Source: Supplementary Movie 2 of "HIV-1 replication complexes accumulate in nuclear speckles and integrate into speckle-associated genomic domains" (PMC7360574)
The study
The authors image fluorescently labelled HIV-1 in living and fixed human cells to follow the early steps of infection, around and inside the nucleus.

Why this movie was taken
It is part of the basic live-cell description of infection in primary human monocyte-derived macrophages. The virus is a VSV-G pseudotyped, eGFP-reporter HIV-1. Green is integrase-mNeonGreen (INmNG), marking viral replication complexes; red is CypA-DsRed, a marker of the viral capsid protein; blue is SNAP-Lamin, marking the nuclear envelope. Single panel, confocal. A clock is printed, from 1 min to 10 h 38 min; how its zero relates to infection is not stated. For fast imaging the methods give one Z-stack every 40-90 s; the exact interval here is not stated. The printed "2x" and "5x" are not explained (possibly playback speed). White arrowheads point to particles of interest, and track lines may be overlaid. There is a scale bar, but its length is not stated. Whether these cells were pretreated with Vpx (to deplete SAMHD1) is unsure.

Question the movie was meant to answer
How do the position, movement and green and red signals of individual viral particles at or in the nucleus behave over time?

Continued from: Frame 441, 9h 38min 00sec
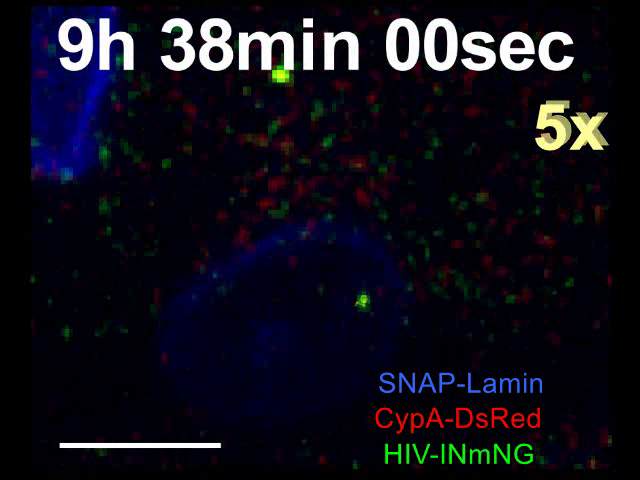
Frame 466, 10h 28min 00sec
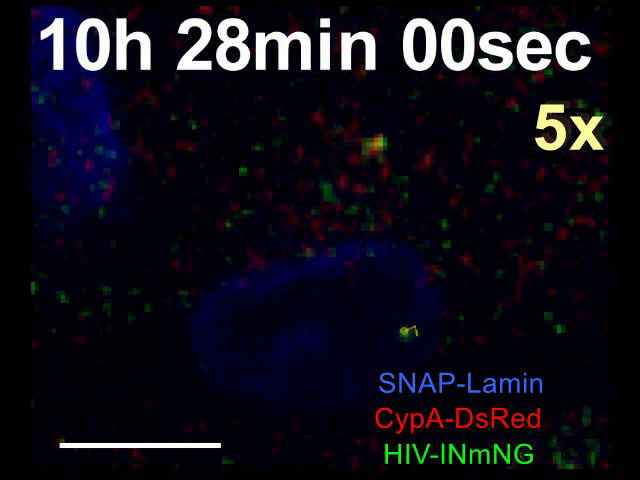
The captured complexes remain a single cluster, nearly four hours after the second merge, and again follow the nucleus that holds them. Their INmNG almost vanishes at 9h 48min but is back by 9h 50min, so they had left focus. The nucleus slides sideways by about a tenth of its width between 9h 54min and 10h 2min, then moves away from the neighbouring cell through 10h 28min. INmNG follows both steps, ending slightly nearer its closest end lamina. The nucleus also flattens and becomes kidney-shaped by 10h 20min, so this small relative change probably reflects deformation rather than escape from chromatin or a compartment. CypA-DsRed is not evident in the cluster.

Other viral particles reach this nucleus from the side facing the neighbour. One bright in both markers sits on the rim at 9h 44min and is gone from there by 9h 48min. INmNG lies on the same facing lamina from about 9h 52min to 9h 58min, with CypA-DsRed clear at 9h 58min, then leaves. These may be brief dockings by cores that still hold capsid, or endosomes passing over the envelope; neither is seen to enter.

The neighbouring nucleus retreats, then returns from 10h 2min with a rounded end. Both markers speckle it from 10h 12min, but its blurred rim by 10h 28min suggests a grazing view, so these puncta may lie over it.

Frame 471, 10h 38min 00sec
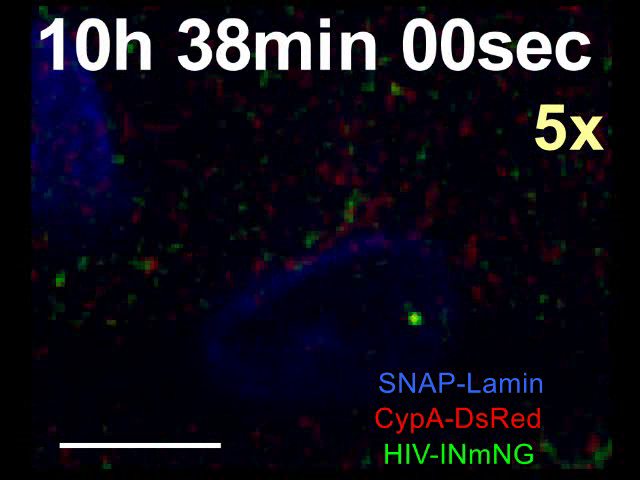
The captured complexes end the movie still held together, about four hours after the second merge and more than nine after the first. Their INmNG spot mostly jitters and drifts slightly toward the lamina facing the neighbour, while the nucleus shifts by only about a twentieth of its width and that lamina straightens. INmNG dims at 10h 32min but is compact and bright at 10h 38min, so the weak signal at 10h 28min was not lasting integrase loss. The spot's tint is probably the track marker, not regained CypA-DsRed.

The dual-marker particle outside is gone by 10h 30min, and INmNG at the neighbour's rim at 10h 32min does not persist, so neither supports docking.

The long retention fits a shared nuclear compartment or chromatin domain, but without a speckle, DNA or direct capsid label, the site, integration and remaining capsid stay unresolved. No diffuse eGFP appears, so productive infection is not shown.

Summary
HIV-1 replication complexes enter a macrophage nucleus through an intact envelope, then collect at one site and stay there. At 1 min, one INmNG complex with some CypA-DsRed sits on the lamina, probably tethered to a pore through its capsid. Its CypA-DsRed falls to background at about 32 to 33 min, while it is still at the rim, and it is inside by 37 to 38 min. It wanders beneath the envelope, briefly nears and leaves a complex already inside, then merges with it at about 1h 16min. The pair shares a single INmNG spot for hours (2h 32min). A second nearby spot is suggested at 5h 59min, resolved by 6h 15min to 6h 19min and still separate at 6h 43min; the two join at about 6h 44min. One cluster is then seen to 10h 38min, apart from an unshown gap from 7h 04min to 7h 32min. Meanwhile the nucleus migrates, folds and reshapes, carrying the cluster with it. Chromatin or a nuclear compartment probably retains the complexes. No diffuse eGFP appears, so productive infection is not shown.

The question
Partly answered. Position and movement are fairly clear: one complex rests at the rim (1 to 36 min), enters by 37 to 38 min, then moves locally and joins others (1h 08min to 1h 32min; 6h 15min to 6h 44min). Later displacement mostly follows the nucleus (8h 14min to 10h 38min). INmNG fluctuates but recovers, whereas CypA-DsRed flickers at the rim, is lost there minutes before entry and stays inapparent inside. Particles outside still carry both markers (2h 32min, 5h 59min), arguing against general bleaching; some reach the rim (about 4h 33min, 9h 44min) and are not seen to enter. The movie cannot show whether capsid itself is lost, whether merged complexes physically join, or what holds them. It follows one main nucleus, and the identity of the complex that joins second is uncertain.

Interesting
1. Separate complexes converge twice on one site (about 1h 16min and 6h 15min to 6h 44min). The site may capture arriving complexes. I am fairly confident they stay together, less so about the cause. Label speckles and chromatin, compare encounters with simulated random motion, and disrupt capsid–CPSF6 binding.

2. The second cluster stretches in different directions (6h 44min to 6h 59min; 8h 45min and 8h 53min) but becomes compact again. Complexes may lie side by side and turn within a small space. Confidence is low, because scan motion or track lines could mimic this. Image differently coloured integrase labels with fast super-resolution microscopy.

3. The cluster keeps roughly its depth while the nucleus shifts and deforms (3h 24min to 4h 1min; 8h 14min to 9h 1min). This suggests mechanical coupling to chromatin or a compartment. Confidence is moderate, as depth and rotation are poorly resolved. Track labelled chromatin loci alongside INmNG in three dimensions, and block integration to test whether retention requires it.

